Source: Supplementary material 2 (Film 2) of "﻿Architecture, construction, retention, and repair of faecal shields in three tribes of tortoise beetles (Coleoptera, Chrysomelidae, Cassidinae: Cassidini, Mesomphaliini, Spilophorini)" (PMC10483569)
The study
The authors use field observation, rearing, dissection, photography and film to ask how tortoise beetle larvae build, carry and repair the shield of faeces and cast skins (exuviae) held over the body on paired caudal processes, and which body parts are involved.

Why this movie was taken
It records the behaviour of one live, unlabelled Cassida sphaerula larva from South Africa; the host plant is Arctotheca prostrata. Single colour view through a magnifying camera, no stains or markers. The dark mass is the shield; the spiny lateral projections are scoli. The larva also has an extensible, telescopic anus at the rear, near the shield. Instar and any prior treatment are not stated for this film. Real-time speed, listed as 3.08 mins (probably 3 min 8 s); many frames are duplicates. No scale bar or clock.

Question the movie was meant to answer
What does the larva do with its telescopic anus, does anything come out of it, and how does it relate to the shield?

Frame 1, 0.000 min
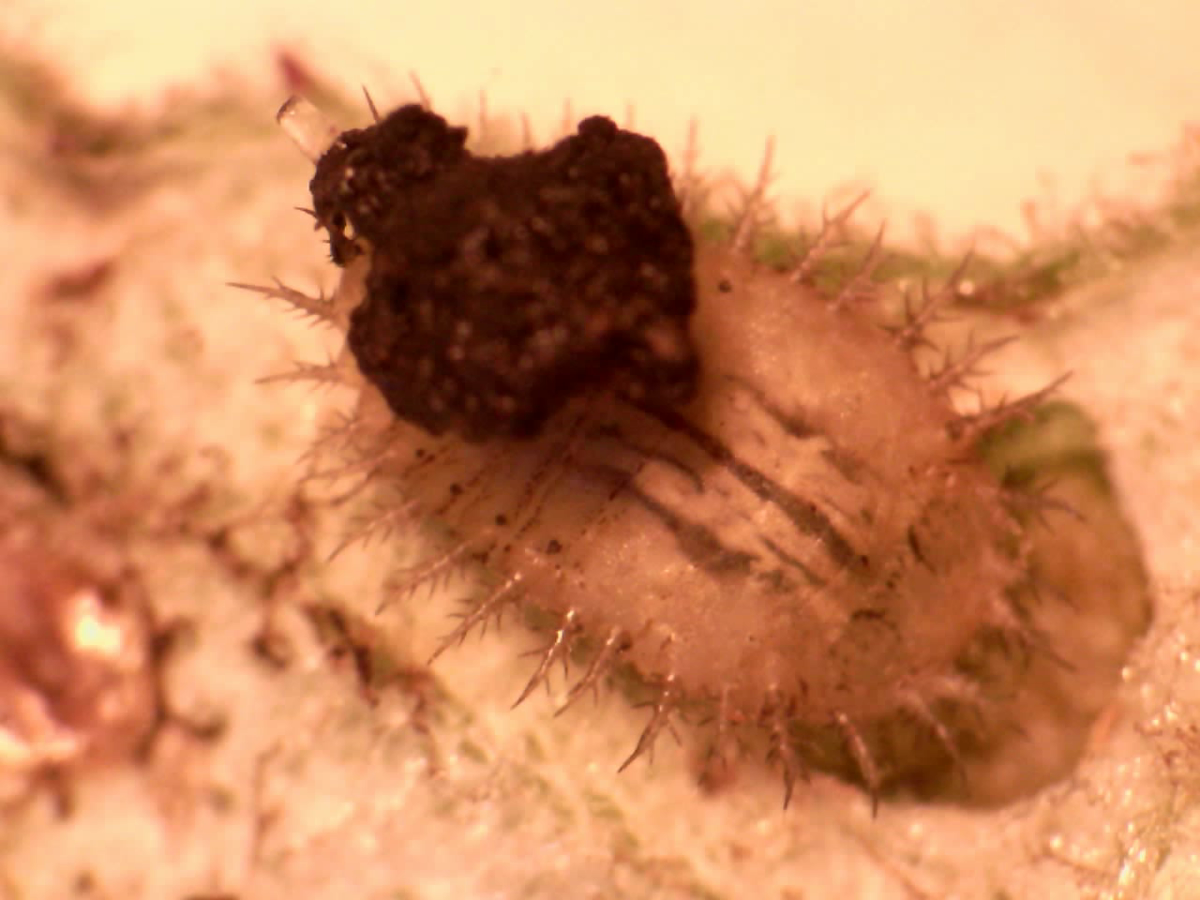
A tortoise beetle larva is carrying its own waste as a roof while it sits at a feeding site. Its head end faces a greenish, thinned patch of leaf, probably where it has scraped away the pale surface and the tissue beneath, and branched scoli fringe its flattened body. The shield covers the rear part of its back as a compact, granular, lobed mass, which fits faeces packed onto a scaffold of cast skins. Small spines project from the lobe nearest the tail and may be scoli of an old exuvia.

In cassidine larvae generally, paired caudal processes hold the shield and can tilt it, while a muscular, telescopic anus, probably extended by blood pressure, places fresh faeces onto it. The shield is thought to deter predators, and feeding supplies the material to keep it built. The film asks what this anus does, whether it releases anything, and how it meets the shield.

At this moment a pale, translucent tube with a dark-rimmed end projects past the rear edge of the shield. This is probably the anus, already extended, with its tip pointing away from the shield. No pellet or droplet is evident at the tip, and one frame cannot show whether the tube is moving.

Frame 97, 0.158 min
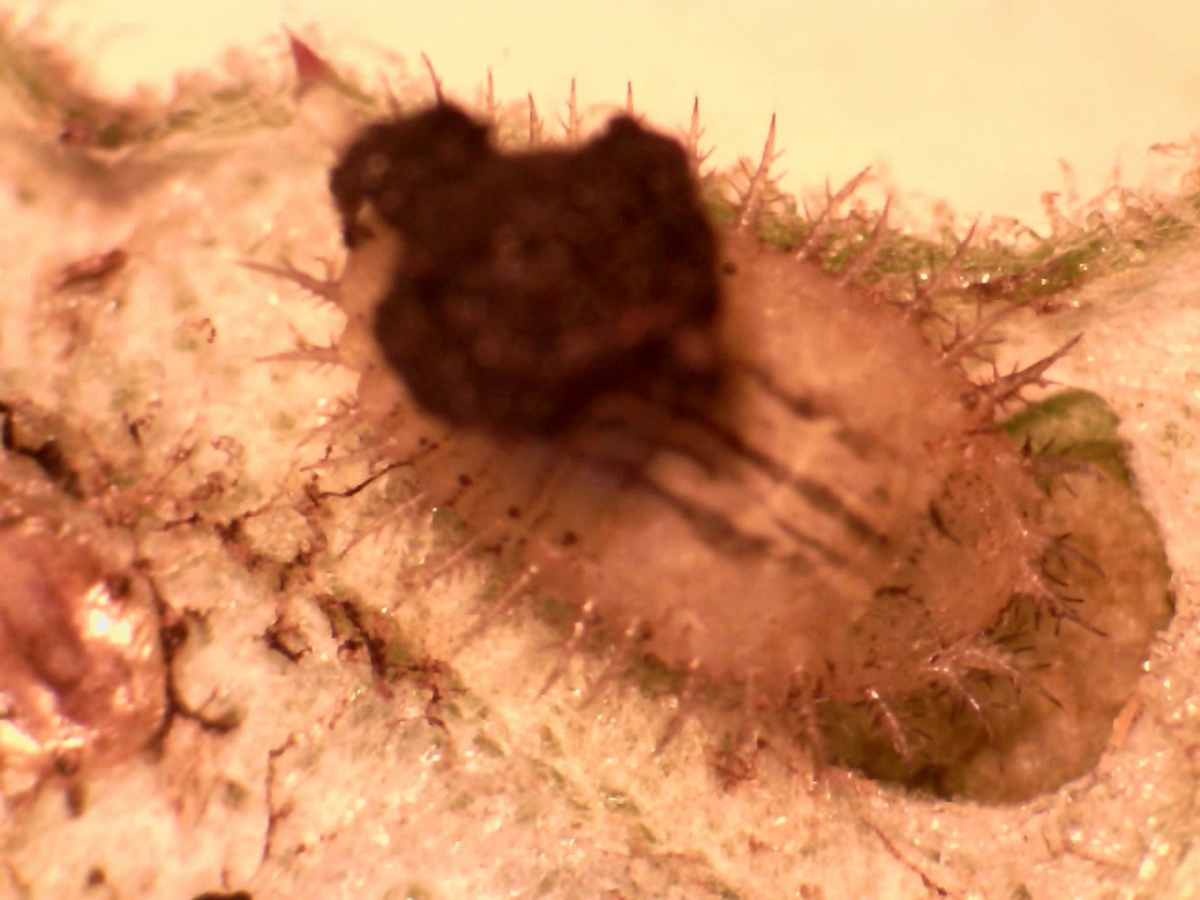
The larva stays on the spot but rocks its hind body and tilts its shield once. Over roughly the first five seconds the shield creeps headward by nearly 3% of body length while the leaf stays fixed. The mid-back spots and rear scoli move only about a quarter as far, and small spines on the tail-side lobe drop out of focus as if lifted or turned. Within the next two seconds much of the shift is undone. The caudal processes, or the abdominal tip that carries them, are probably flexing, though the shield's height may exaggerate its travel. This is not walking.

The anal tube stays extended beyond the shield throughout and is carried along with it, with no pellet or droplet visible and no bend toward the shield. Such a sustained posture probably needs maintained blood pressure, with muscles steering or retracting the tube, but neither can be seen here.

By the end the tube is only a pale blur with a darker tip as focus drops to the leaf, so it has not visibly retracted. The shield blurs while the marginal scoli and leaf hairs sharpen, which shows that the waste is held well above the leaf. The feeding patch has not visibly grown.

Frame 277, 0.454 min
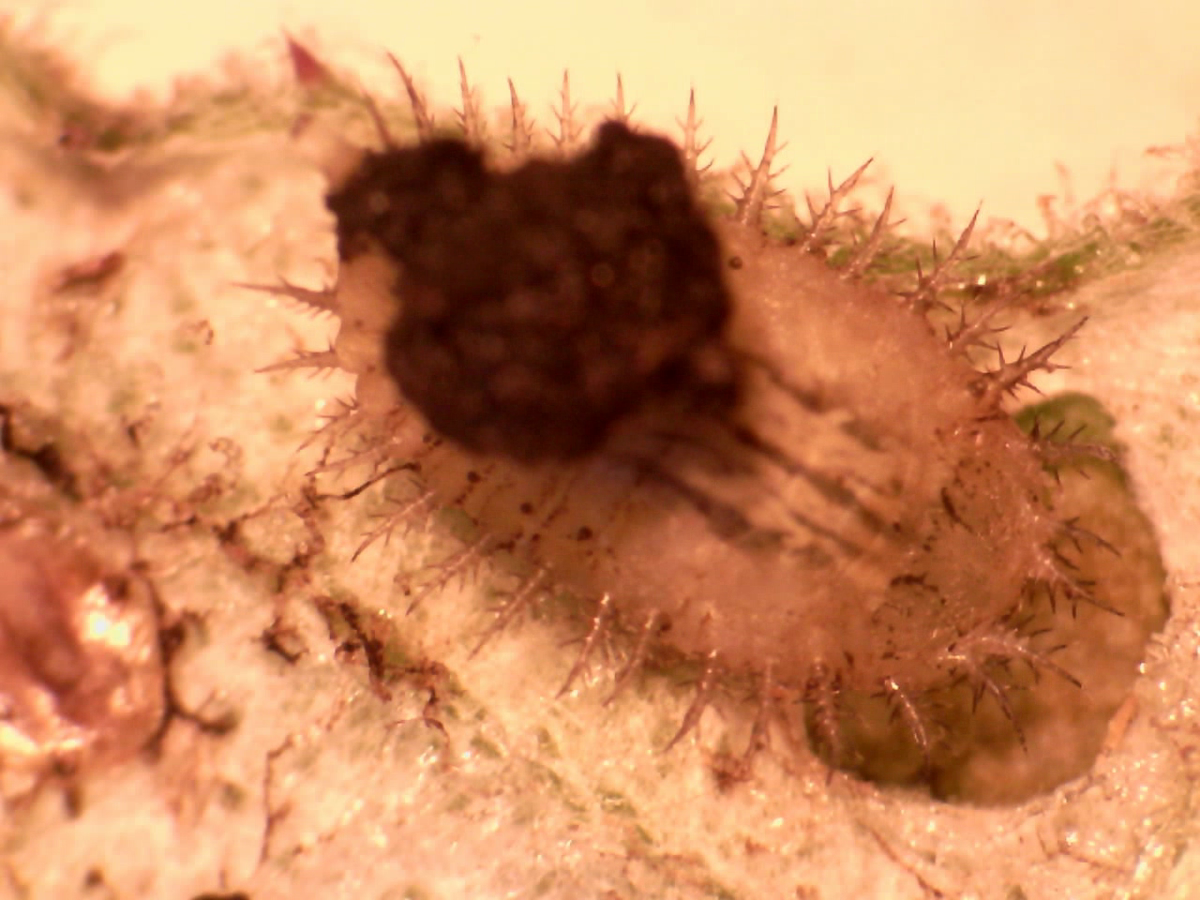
The larva stays put but appears to shift its shield slightly, while its anal tube remains extended. The shield's tail-side lobe draws in over the back while its front edge creeps headward over the dorsal stripes, uncovering more of the marginal scoli along the leaf edge. The body spots and leaf move less, so this is not walking. The far lobe moves less, which suggests a small tilt, most of it in the first half of the interval. The paired caudal processes, or the abdominal tip that carries them, are probably flexing a little. Because the shield stands well above the body, changing focus or a slight change in viewing angle could account for some of the shift.

Beyond the tail-side lobe the tube's dark tip stays visible as a blurred spot through most of the interval, and the pale tube behind it becomes clear again as focus rises at the end. The larva therefore keeps its anus out, pointing away from the shield. No droplet, pellet or fresh addition to the shield is visible, and the feeding patch has not visibly grown. This reads better as a posture adjustment than as shield building.

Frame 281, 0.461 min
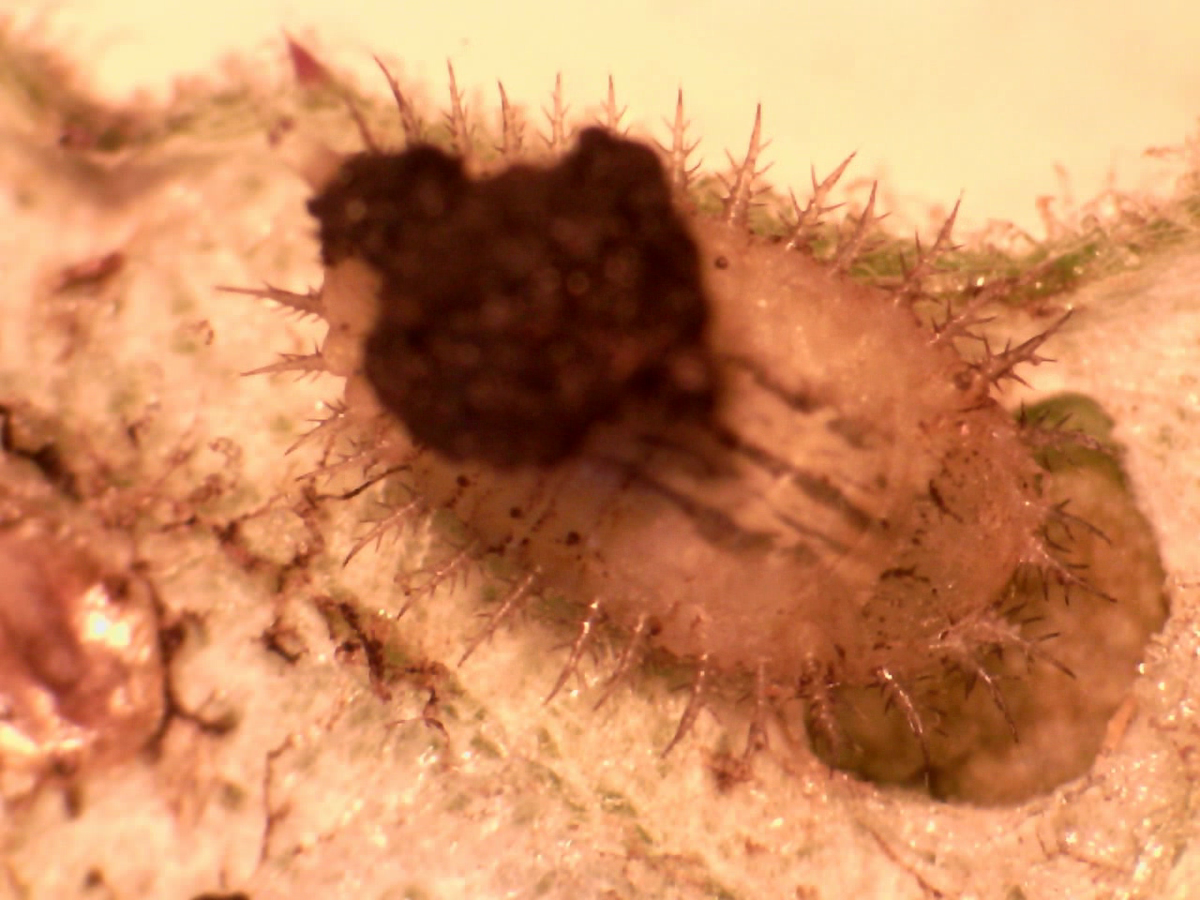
The larva makes a small, quick jerk of its whole body, rearward and slightly pivoting, while its feet probably stay planted. Body spots and marginal scoli shift together by roughly 1.5% of body length, yet the feeding patch and nearby leaf marks stay fixed, so this is true movement rather than camera drift. The shift takes less than half a second. Probably the leg or body-wall muscles contract briefly to rock the trunk, perhaps as a postural adjustment or in response to a disturbance. A single short step cannot be excluded because the legs are hidden.

The shield travels with the trunk and keeps its shape. Its displacement is only slightly larger than the body's, so a separate swing of the caudal processes need not be invoked. The anal tube is carried rearward with it, still extended beyond the tail-side lobe as a pale, blurred cylinder with a dark-rimmed tip, and no droplet, pellet or new shield material appears.

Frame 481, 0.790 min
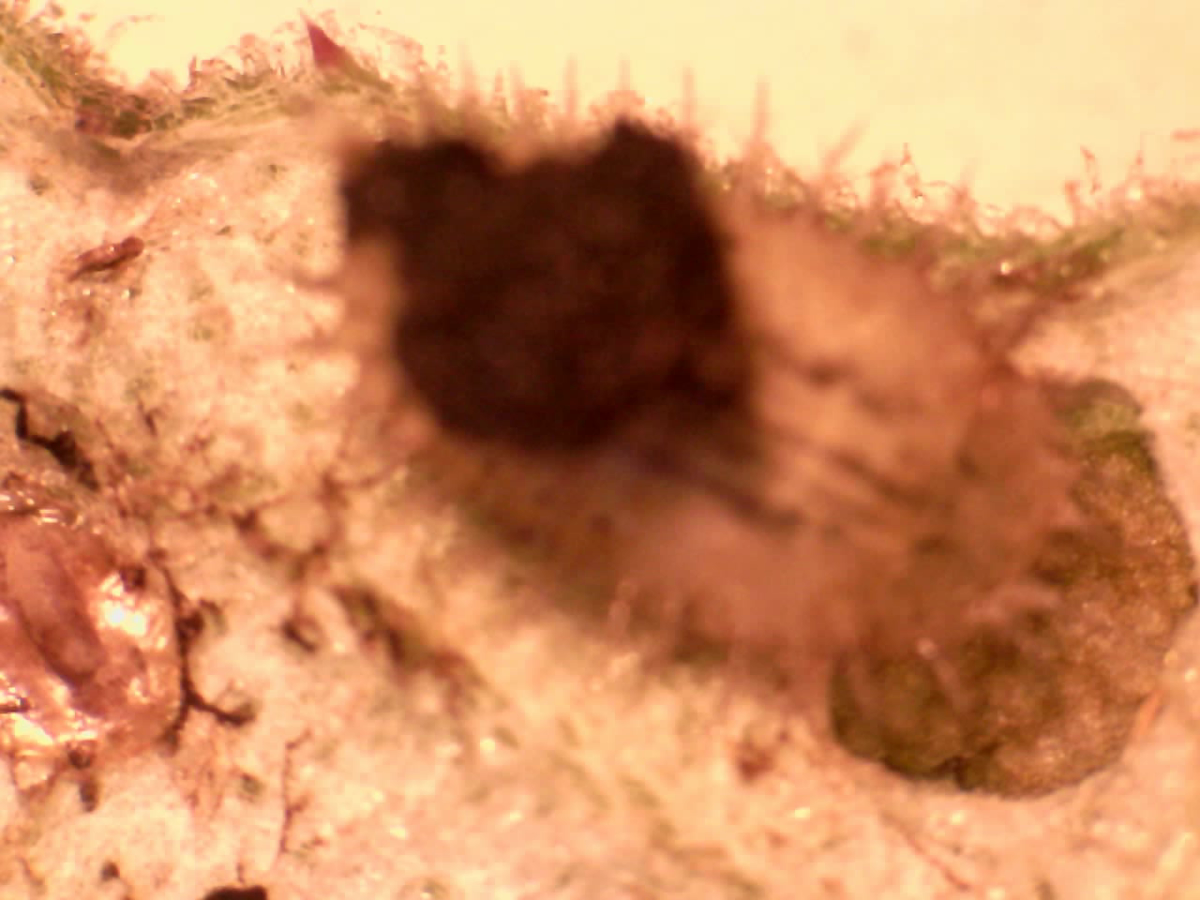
The larva holds its posture for these twenty seconds, with its anal tube still extended and no sign of another jerk or of shield building. Shield, dorsal stripes and feeding patch all shift together by similar amounts, so the larva has neither walked nor clearly tilted its shield. The shield keeps its two-lobed outline and gains no fresh material. Holding it still probably takes little more than steady tone in the abdominal tip, but the caudal processes are hidden.

For the first few seconds the tube stands clear of the tail-side lobe as a pale cylinder with a dark-rimmed tip, not touching the shield. As focus sinks to the leaf it fades to a blurred dark spot, so a small anal movement could be missed. The pale tissue in the shield's tail-side notch is separate from the tube and looks like body margin. I see no droplet.

The feeding patch now shows a sharp rim and a finely granular green-brown floor, which supports the earlier idea that the larva stripped the pale surface layer and left some tissue beneath. The patch has not visibly grown, and the mouthparts are hidden, so active feeding cannot be judged.

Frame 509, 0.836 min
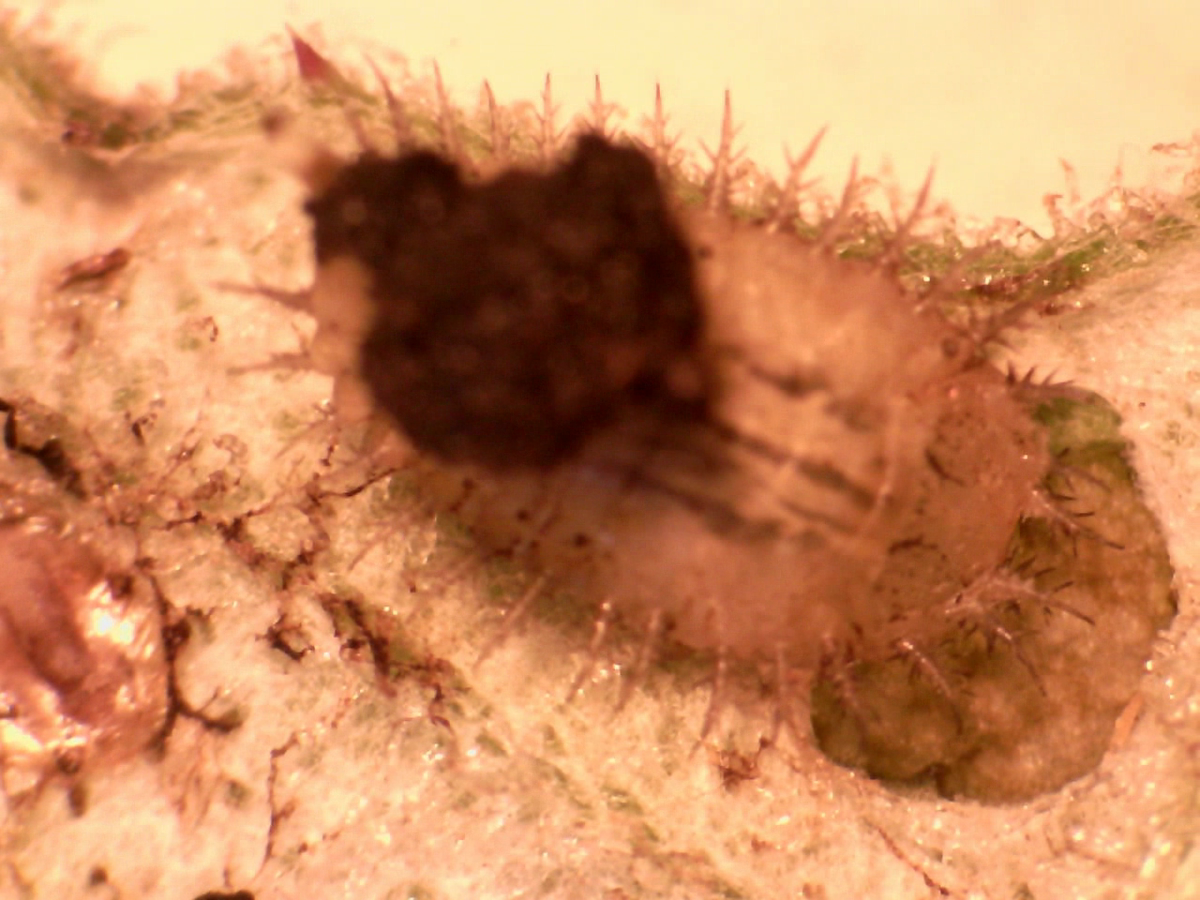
The larva holds its posture for these three seconds, with its shield kept raised over its rear and no sign of building or repair. Shield, dorsal spots and marginal scoli move slightly farther than the leaf marks, but they do so as focus rises from leaf to larva. I read that as mainly parallax, though a slight body shift remains possible.

The branched scoli now stand out as a fringe around the flattened body, those at the head reaching over the feeding patch. In cassidine larvae such scoli probably help sense and fend off small attackers. Two tail-side scoli arise from the pale tissue beside the shield's notch, which strengthens the reading that it is body margin, not anus.

Beyond the tail-side lobe the anal tube is still extended, its pale shaft blurred and its tip a darker spot. Its position relative to the shield has not clearly changed, so the larva is keeping the tube out rather than extending it anew. I see no droplet or pellet, and no contact with the shield can be resolved.

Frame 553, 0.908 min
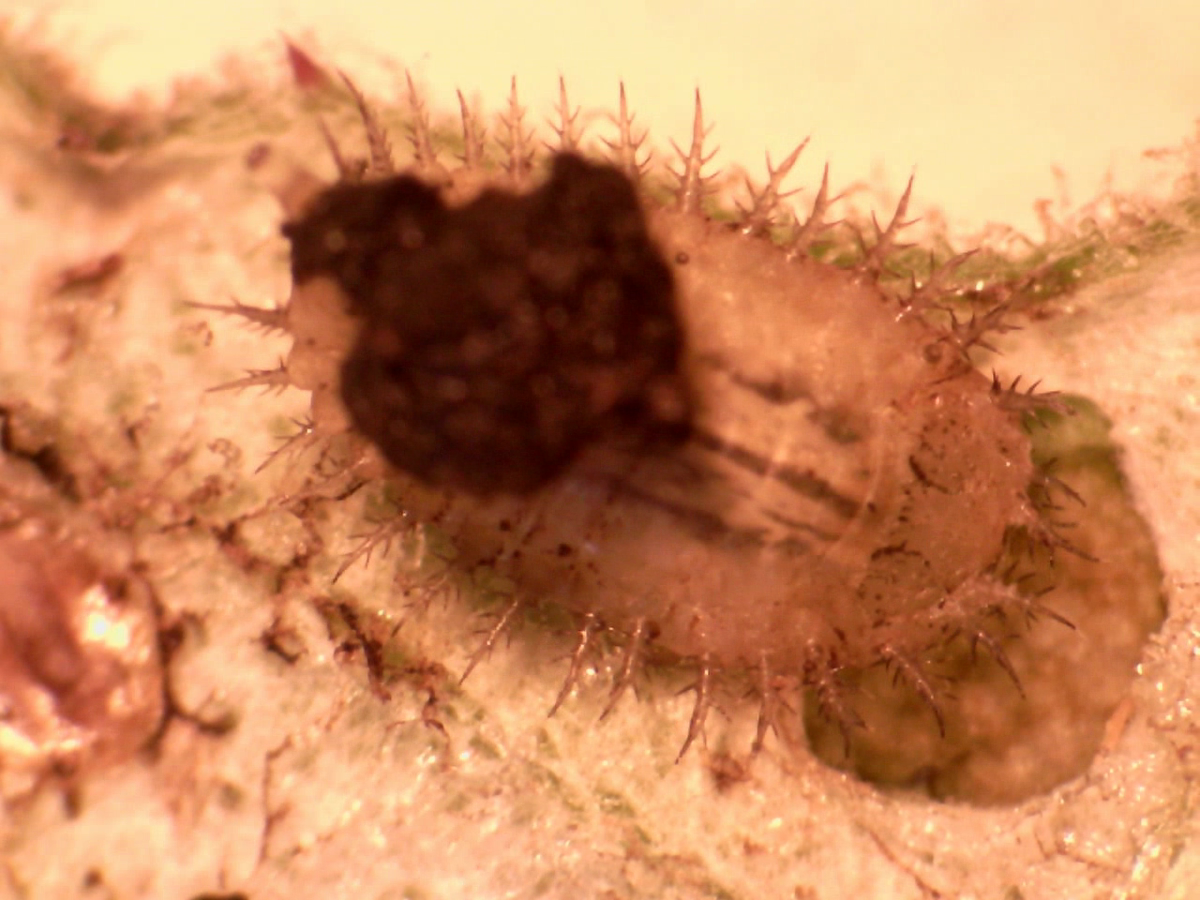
The larva is still resting, with its shield held over its rear and nothing visibly added. Scoli, dorsal spots and shield shift farther than the leaf, the scoli beside the shield somewhat more than those over the feeding patch. The shield shifts about 1% of body length farther than the dorsal spots, as its greater height would predict while focus is rising, so no tilt is evident. I read most of this as parallax, although a slight rearward shift or stretch of the trunk remains possible.

The pale tube with a darker end is still there just beyond the shield's tail-side lobe. It moves with the larva rather than the leaf, as expected of the anal tube. The larva is keeping the tube extended without depositing anything, probably through maintained blood pressure. The tube remains blurred, so slow pulsing, a small bend or a clear droplet could be missed.

The shield's surface resolves into small rounded lumps, consistent with faecal portions packed together.

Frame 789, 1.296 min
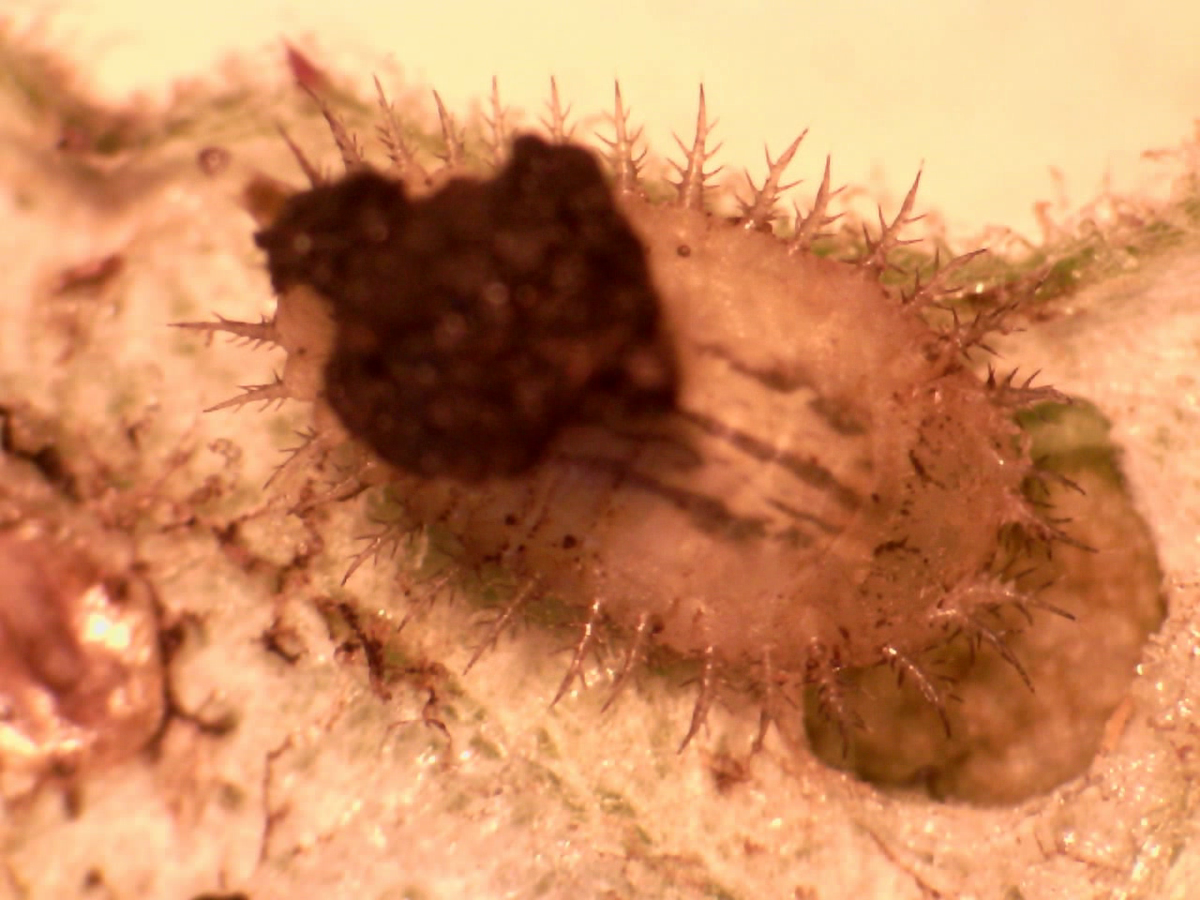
The larva keeps its anal tube extended, and by the end brown material is entering it. Early in the interval, with focus raised to the shield, a pale, translucent cylinder with a glossy dark end stands clear of the tail-side lobe. This confirms the earlier blurred projection as the anus, held out without touching the shield.

About five seconds before the end the rear abdomen shifts rearward within some two seconds and then stays there. Shield and tail-side scoli move by roughly 2% of body length, the dorsal spots by less than half as much, and leaf and feeding patch stay put, so body-wall muscles are probably bending or stretching the rear and carrying the shield with it. The shield's greater height may exaggerate its share.

In the last two seconds the tube's base darkens from pale to brown next to the shield, while the outer half stays pale. The brown is probably hindgut contents moving into the tube. The small ring beyond it is the tube's own dark-rimmed tip, which has been in view throughout, so nothing has been released yet. The shield has gained nothing visible.

